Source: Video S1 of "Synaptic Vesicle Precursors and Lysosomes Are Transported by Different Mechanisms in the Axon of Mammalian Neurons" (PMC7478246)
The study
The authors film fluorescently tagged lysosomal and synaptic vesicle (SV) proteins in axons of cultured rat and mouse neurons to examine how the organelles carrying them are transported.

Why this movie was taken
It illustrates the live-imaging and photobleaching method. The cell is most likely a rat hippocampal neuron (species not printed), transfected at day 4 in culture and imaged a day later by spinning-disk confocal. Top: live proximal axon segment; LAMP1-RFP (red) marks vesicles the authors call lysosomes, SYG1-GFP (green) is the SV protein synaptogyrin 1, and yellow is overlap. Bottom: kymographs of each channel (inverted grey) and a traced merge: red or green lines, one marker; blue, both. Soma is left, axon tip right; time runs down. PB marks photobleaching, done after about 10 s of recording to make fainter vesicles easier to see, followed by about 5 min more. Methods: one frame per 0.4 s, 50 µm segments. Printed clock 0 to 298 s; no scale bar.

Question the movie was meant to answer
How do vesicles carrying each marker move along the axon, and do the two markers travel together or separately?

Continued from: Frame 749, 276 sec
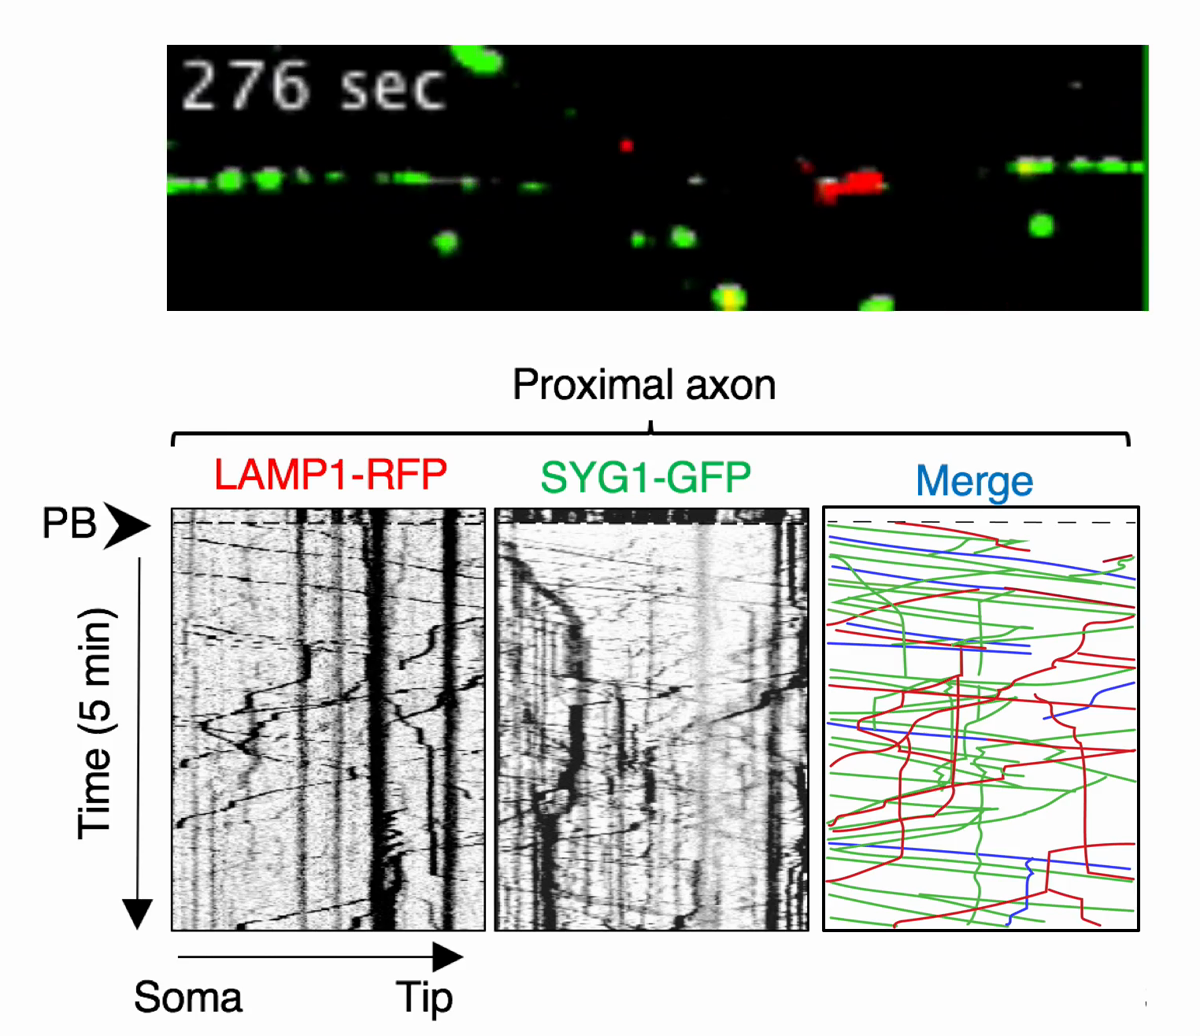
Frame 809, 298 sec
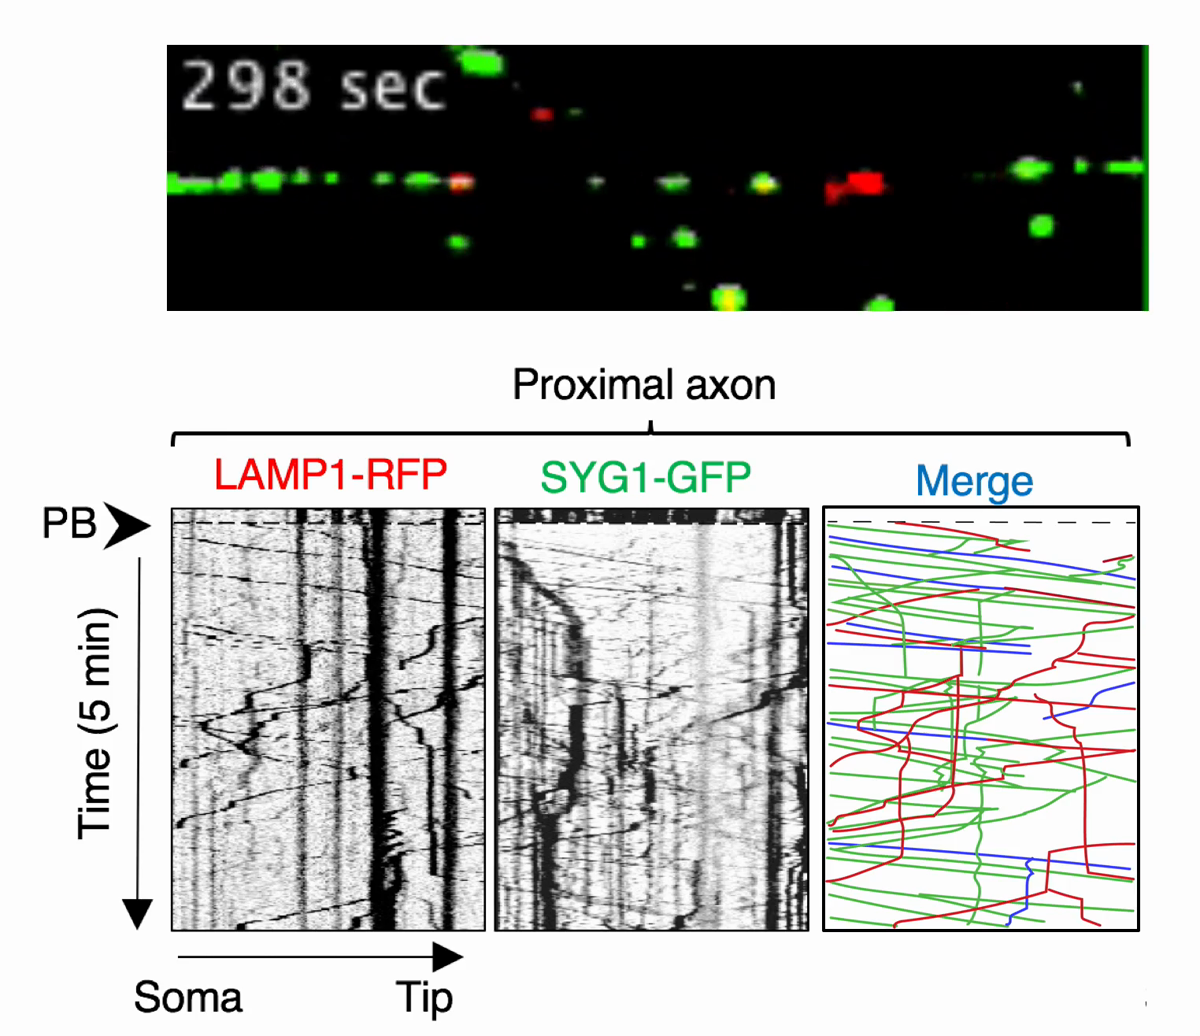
Dynein has probably taken over a carrier holding both proteins, a second good case for co-transport here. SYG1 and LAMP1, previously hard to separate from the main swelling's resident LAMP1, lay at its soma-side flank by 287 s. They left together, SYG1 slightly ahead, and by 291 s coincided about 2 µm somaward (50 µm scale), then barely moved through 298 s. The joint movement was short, but the spot now stands clear of resident LAMP1. The tracing's two-marker path bends somaward here too. The swelling left behind is again nearly SYG1-free, so the SYG1 there belonged to visiting cargo.

A LAMP1 carrier without visible SYG1 emerged first from the same swelling and ran about 16 µm somaward from 279 to 295 s, near 1 µm/s, before slowing against the soma-side SYG1 strand. That overlap is probably another encounter. LAMP1 therefore appears to travel both alone and with SYG1.

On the probable crossing neurite, the leading LAMP1 spot reached an off-axis SYG1 structure and was lost. Another followed the same line at about 0.6 µm/s, supporting a separate track.

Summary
The axon carries membrane cargo in both directions; kinesins probably drive tipward runs and dynein somaward ones. At 0 s resident SYG1 hides passing vesicles; by 9 s bleaching has removed most of it, while LAMP1 clusters stay parked. From 9 s to about 102 s LAMP1 carriers run tipward at roughly 1–2 µm/s (assuming a 50 µm strip), and a SYG1 patch creeps into the bleached zone about ten times more slowly, then stalls. From about 120 s somaward LAMP1 traffic dominates the live view, broken by tipward runs such as one at 161–167 s: carriers pause, reverse and pass SYG1 spots that stay behind. At 139 s a fast somaward SYG1 carrier stops at the stalled patch, which slides back by 195 s and splits near 199 s. From about 190 s LAMP1 organelles also move along an oblique path, probably a crossing neurite. By 298 s a LAMP1 carrier has run to the SYG1-rich soma side, and a double-labelled spot sits just somaward of the main swelling, itself again nearly SYG1-free.

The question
The movie answers this partly. Both markers move both ways, in fast runs broken by pauses, and they often travel separately: SYG1 without visible LAMP1 ran somaward until 232 s, and LAMP1 ran somaward without visible SYG1 from 279 to 295 s. Many overlaps were encounters, as at 127, 195 and 229 s. Some carriers probably hold both proteins: the best live evidence is the joint somaward run of about 4 µm from 139 to 147 s, with support from the short joint shift between 287 and 291 s. The authors' tracing adds several two-marker runs, mostly tipward, suggesting shared outbound carriers. Most of those I could not confirm live, and neither frequency nor carrier identity is established from one axon. Other work also finds mixed carriers, but only a small share of SV-protein carriers in worm neurons (PMC11081264) and most outbound VGlut carriers in one mouse study (reviewed in PMC10527734).

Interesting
1. The main swelling regained little lasting SYG1 in nearly 290 s, although cargo passed through it. Its LAMP1 organelles may exchange little membrane with SYG1 carriers. Moderately sure; low SYG1 supply is an alternative. Test: bleach single swellings repeatedly, and add markers of acidity and protease activity.

2. A fast SYG1 carrier stopped at the stalled patch at 139 s and SYG1 there rose about threefold; near 199 s the patch split and one part left at about 1 µm/s. The site may trap and release single carriers. Fairly sure of the arrival and split, unsure whether the same carrier left. Test: correlative electron microscopy, photoconversion of single carriers, or acute disruption of actin or synapsin.

3. A LAMP1 carrier paused for about 90 s while another apparently overtook it, then ran off tipward past the last swelling, so pausing may depend on the organelle's own motors or tethers. Moderately sure, but the probable crossing neurite makes identities near the main swelling uncertain. Test: label single neurons with a membrane fill, map microtubules and endoplasmic reticulum, and acutely inhibit dynein or kinesin.

